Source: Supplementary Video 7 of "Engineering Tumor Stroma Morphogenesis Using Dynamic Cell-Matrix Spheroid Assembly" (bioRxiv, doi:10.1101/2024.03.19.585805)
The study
The authors culture mouse (MC38, CT26) and human (HT-29) colorectal cancer cell lines in ultra-low attachment round-bottom wells, alone or with a low concentration of matrix material (decellularized pig small intestine submucosa, purified Type I Collagen or Matrigel), and compare how the cultures develop.

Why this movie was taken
It is one of a set of live time-lapse movies comparing cell lines and matrix types. According to the file name, this one shows CT26 mouse colorectal cancer cells with Type I Collagen, day 0 to 3. Collagen was matched to the soluble collagen content of the intestine matrix condition. About 2,500 cells were seeded per well of a 96-well plate in 100 µL. Single panel, greyscale transmitted light, no fluorescent marker; the collagen is not labelled. 10x objective; imaging began within 5 minutes of plating, one image every 15 min, with pauses for feeding. At that interval 192 frames would cover about 48 h, so the exact span is unsure. No clock or scale bar is visible in the frames supplied.

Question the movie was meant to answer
How do the arrangement and position of CT26 cells in the well change over time when Type I Collagen is added, and on what timescale?

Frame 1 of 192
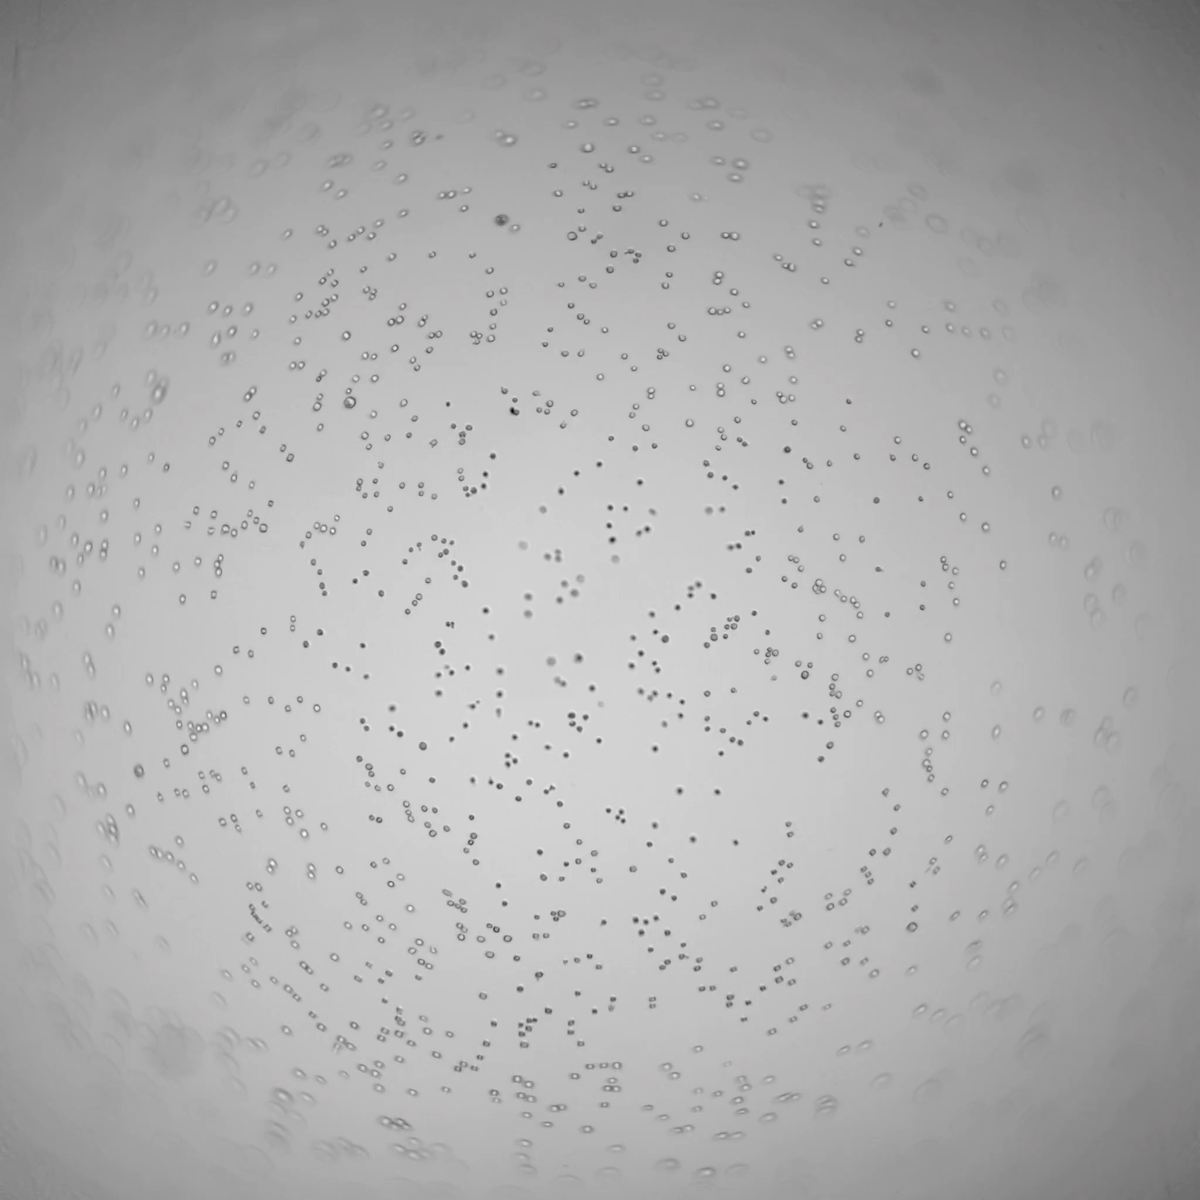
CT26 cells, a mouse colon carcinoma line, have just been dissociated and dropped into a well they cannot grip: the ultra-low attachment coating resists protein adsorption, so the only footholds are other cells and the added collagen. In other systems, neutralised Type I Collagen assembles into fibrils as it warms, usually within an hour or so. Cells bind these through integrins such as α2β1 and pull on them with actomyosin, drawing matrix and neighbours together. CT26 cells lack E-cadherin yet still form near-perfect spheres in matrix-free spheroid culture, probably through other adhesion molecules (PMC11079191). Collagen is therefore not needed to link them, and it could help gathering or get in its way. The experiment asks which, and how fast, against gravity, which alone can gather cells at the bottom of a round well.

At this moment, minutes after plating, the population is still dispersed. Nearly all cells are separate and rounded, without visible protrusions, as expected after detachment. They lie across the whole imaged part of the bowl, and the shift in focus from centre to rim reflects its curvature. Many of the roughly 2,500 seeded cells are probably still suspended or resting on the wall beyond this view. The scattered pairs and short rows are probably chance neighbours, incomplete dissociation or recent divisions rather than aggregation. No central cluster exists yet. The collagen is invisible here, so its assembly must be inferred from how cells move.

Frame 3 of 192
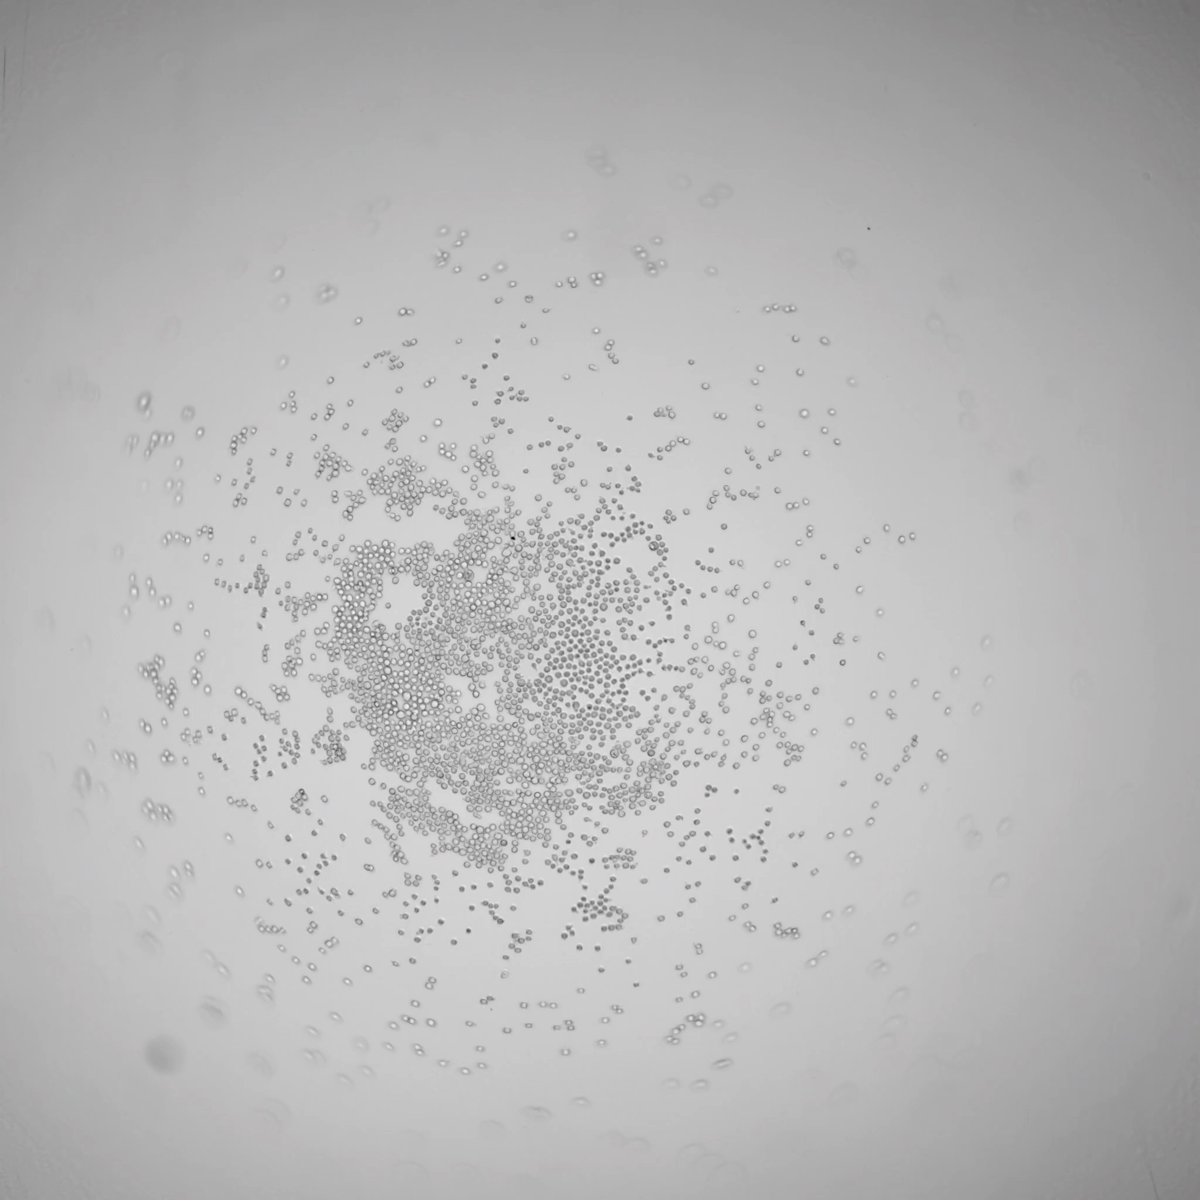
CT26 cells have settled and slid toward the bottom of the bowl, gathering into a loose sheet while a sparser population remains on the slopes. About half an hour has passed at the stated interval. Crawling could not plausibly carry cells this far so soon, whereas a rounded cell sinks at several micrometres per second and can roll or slide down a non-adhesive wall, so gravity is the likely driver. Far more cells are now visible than at the start, too soon for division to explain, so many have arrived from suspension or from higher on the wall.

The sweep is incomplete. In the companion CT26 well without matrix, nearly all cells have by this time packed into one compact disc and the slopes are almost bare. Here about half of the cell-covered area still lies outside the centre. Collagen sticking to cells or to the wall would slow sliding in this way, although uneven seeding could contribute, and there is only one well of each.

Contact is not yet cohesion: cells in the sheet stay round and individually outlined, with no compaction. Ragged gaps and small clumps on the slopes could reflect weak sticking that resists rearrangement. No collagen-driven contraction is evident, but crowding now puts cells within reach of shared fibrils.

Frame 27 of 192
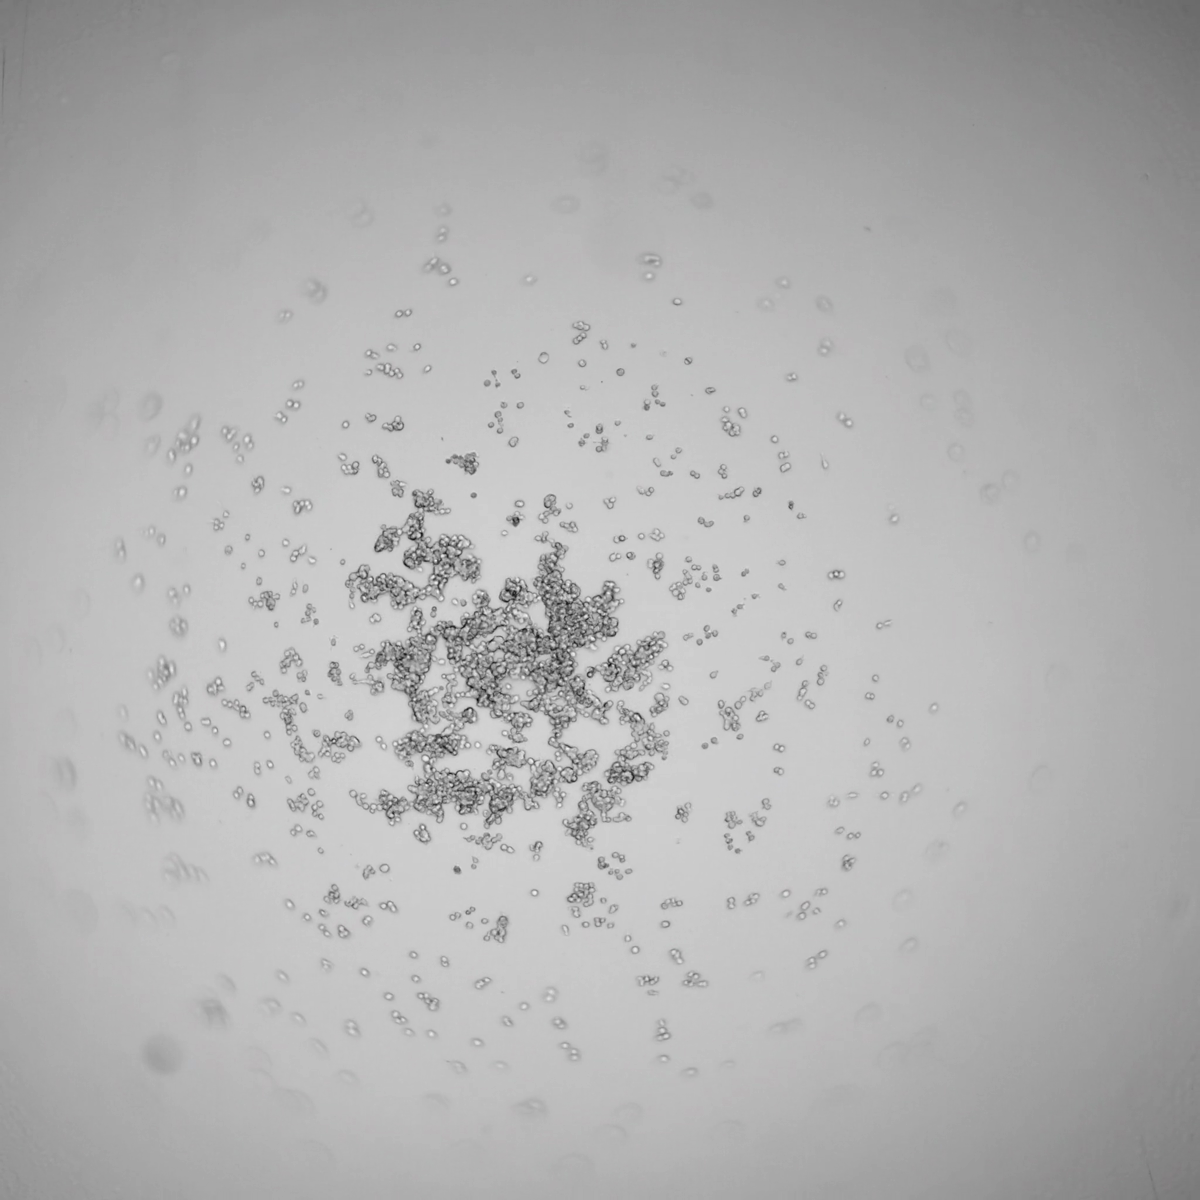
CT26 cells have turned from a heap of touching neighbours into cohesive clumps: over about six hours, the loose sheet has drawn into thick, branching strands separated by widening gaps. The first change was quick. Within one to one and a half hours of the last view, many scattered cells near the sheet had joined it and gaps had opened throughout. Since then the strands have thickened slowly, most strongly in the centre, where cells overlap in layers and their outlines merge. A clump above the core has already parted from it. Round cells still stud the edges, so this is not yet a smooth, compacted spheroid.

CT26 cells without matrix open into the same kind of strands at the same time, so cell–cell adhesion and actomyosin tension are enough to start this. What differs is the next step. After the first hour the matrix-free sheet shrinks by more than half and stays in one piece, whereas here the outer footprint shrinks by only about a quarter and cells contract around many local centres. Collagen therefore seems more likely to anchor or separate clumps than to gather them.

On the slopes, cells mostly stay put as singles, pairs and small clusters, and gravity's sweep has largely stalled. Some singles now bear thin processes or a comet-like tail, which a cell can hold out only if it has something to grip. This well's coating offers little, so unseen collagen on the wall is a likely foothold.

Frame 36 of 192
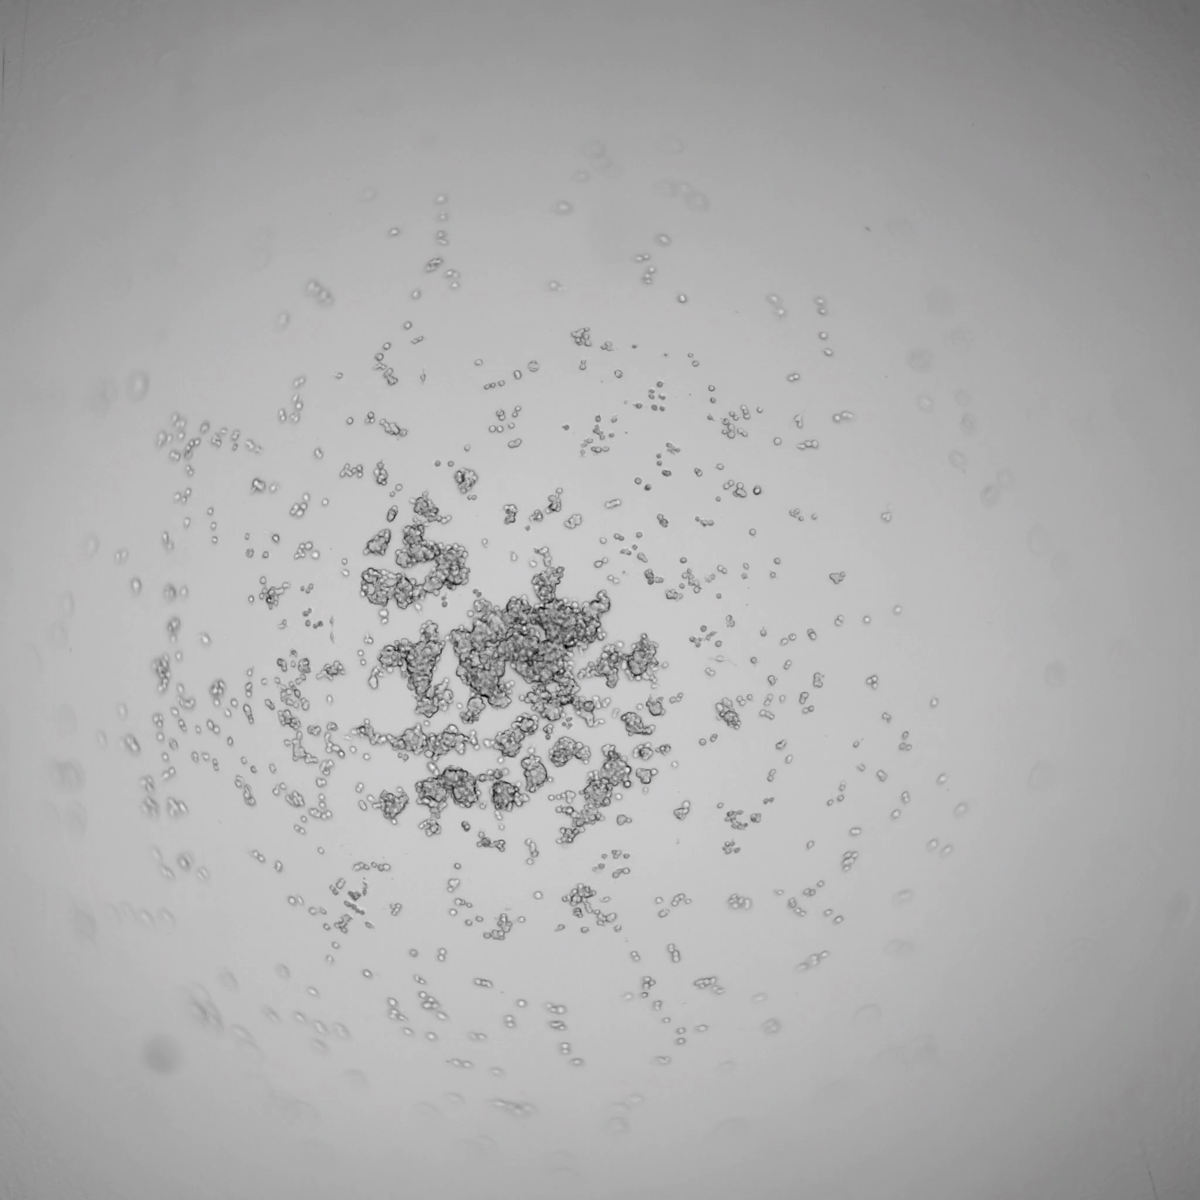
The CT26 clumps are now tightening individually, and the branching network is breaking up. Over a little more than two hours, the central mass closed most of its internal holes and became a denser, continuous core. Around it, thin bridges were lost, leaving separate islands with clearer gaps between them, especially below the core. Several islands have rounder, smoother outlines and less distinct cells, an early sign of compaction. The change was gradual.

This is what happens when tension within each clump exceeds the strength of the links between clumps: cortical actomyosin and growing adhesive contact would favour rounding, and weak necks would give way. Without matrix, CT26 cells at this stage are also rounding but hold together as one lobed clump. The islands here have barely moved toward the core, so something, perhaps collagen gripping their undersides, may be letting their links fail before they can pull each other in.

Slope cells remain scattered, mostly in pairs and small groups, without a visible inward flow. A few are elongated, and one has spread into a spindle with a long thin process at each end, so at least some are actively gripping a surface and are not simply resting where they fell.

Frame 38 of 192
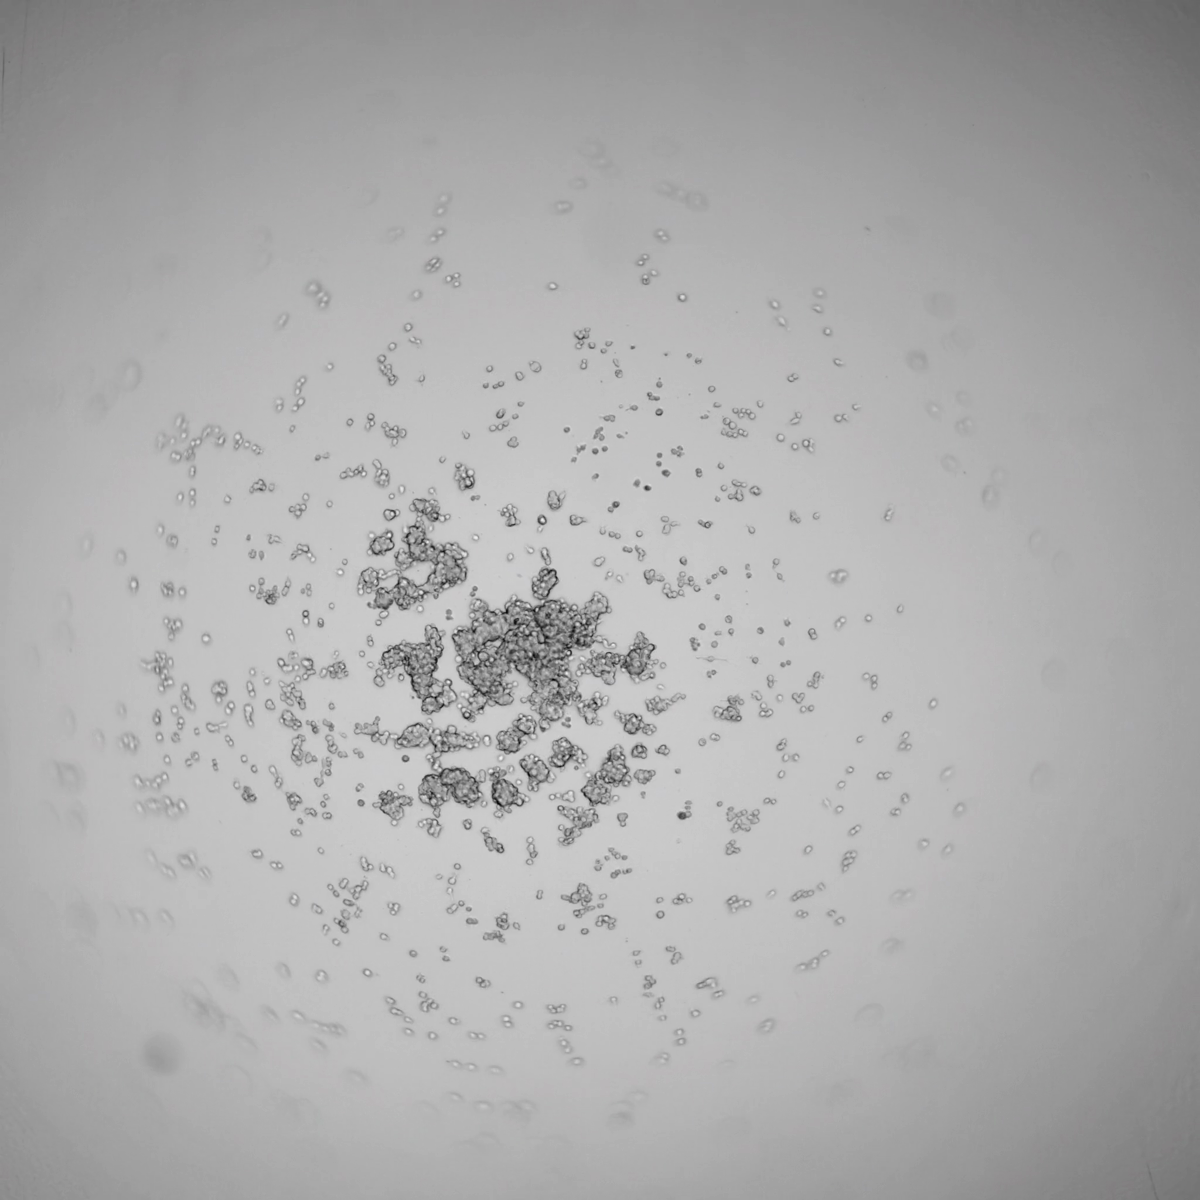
CT26 cells are still rearranging within each clump, and the population is not gathering as a whole. In about half an hour, the open, hooked cluster above and beside the core has closed into a ring around a small gap as its free ends met. The projection on top of the core has drawn into a rounded knob and has almost pinched off, leaving little or no tissue in its neck. Several islands below the core look smoother and more compact.

Joining and rounding both reduce exposed surface, so the likely drivers are cortical actomyosin tension and new adhesive contact. The knob shows a thin neck failing as its two ends round up, while the ring shows that links also re-form where neighbours touch. Breaking and making of contacts therefore go on side by side. Collagen fibrils could help bridge such gaps, but none are visible.

The core has changed little, the islands keep their spacing from it, and slope cells shift only locally. Any collagen-borne tension therefore still appears to act at short range.

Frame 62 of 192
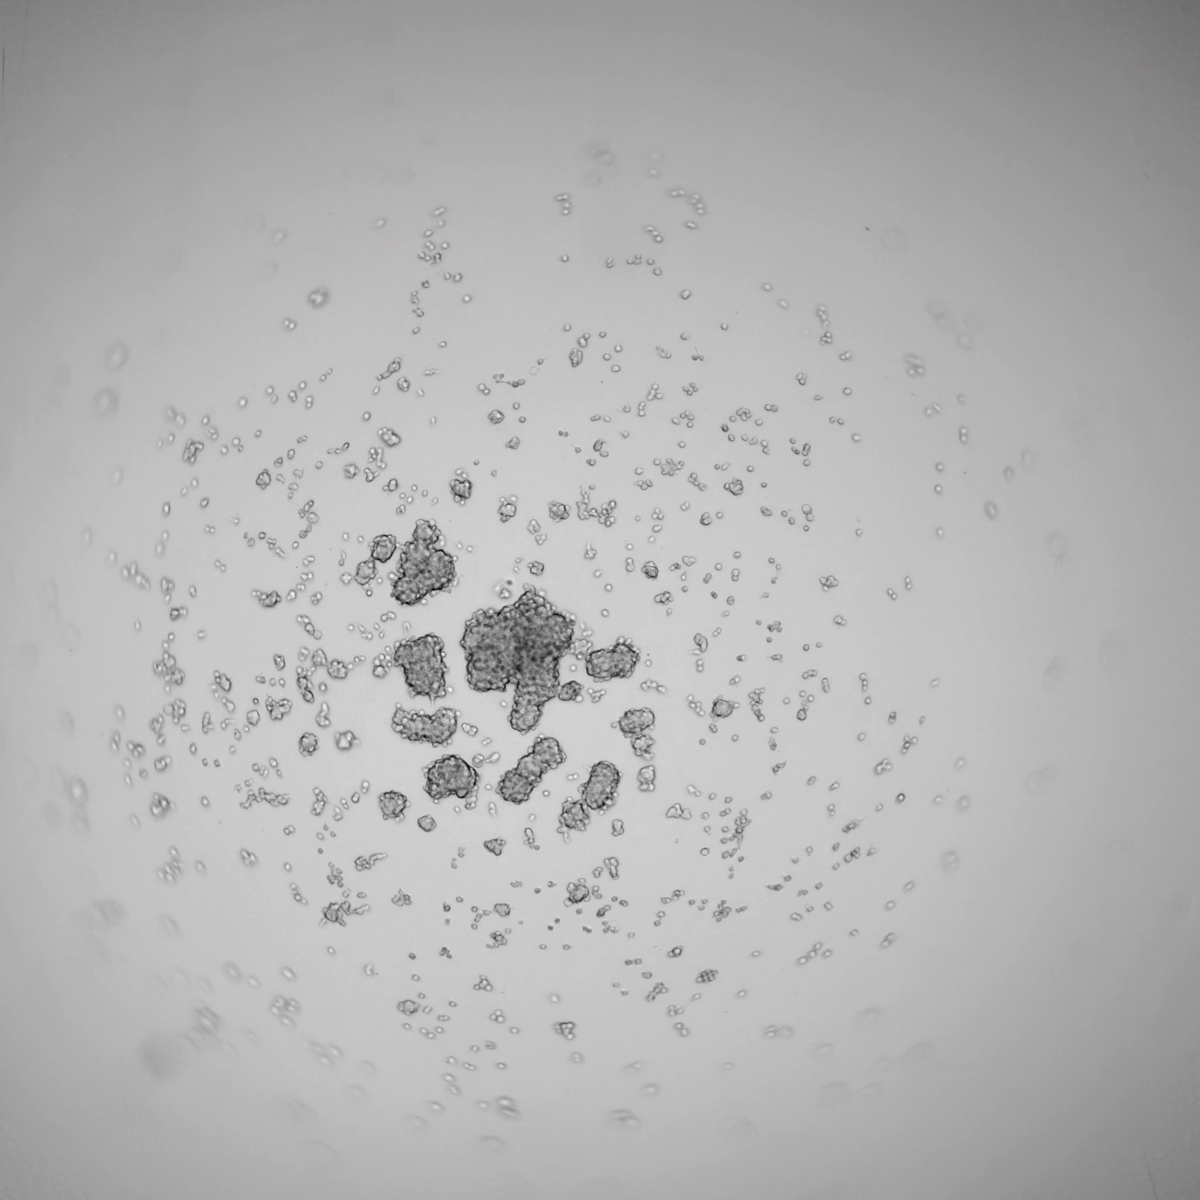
CT26 clumps are behaving like slow, cohesive droplets, fusing where they touch and compacting where they do not. Over about six hours the ring above the core filled its gap within two to three hours and became a solid mass, while the string of cells tying it to a small lobe at its side gave way and left that lobe as a separate satellite. The knob on top of the core settled back onto it. The long strand shortened into a thick bar.

The joins below the core came later. A small island reached its underside about halfway through and became a stalk, and three neighbours then merged into a short, lobed rod. The core has darkened and smoothed as its footprint fell by roughly a third since the islands first separated, so cells are probably stacking into thicker tissue rather than being lost. Fused islands keep their lobes, which suggests that tension is rounding them against internal resistance, perhaps from entangled collagen or limited cell rearrangement.

The main islands still hold their distance from the core, so fusion depends on close proximity. Slope cells are forming small, compact clusters in place, through local adhesion and possibly division. Since the early hours they have crept inward by about half a cell width on average, too little to gather them.

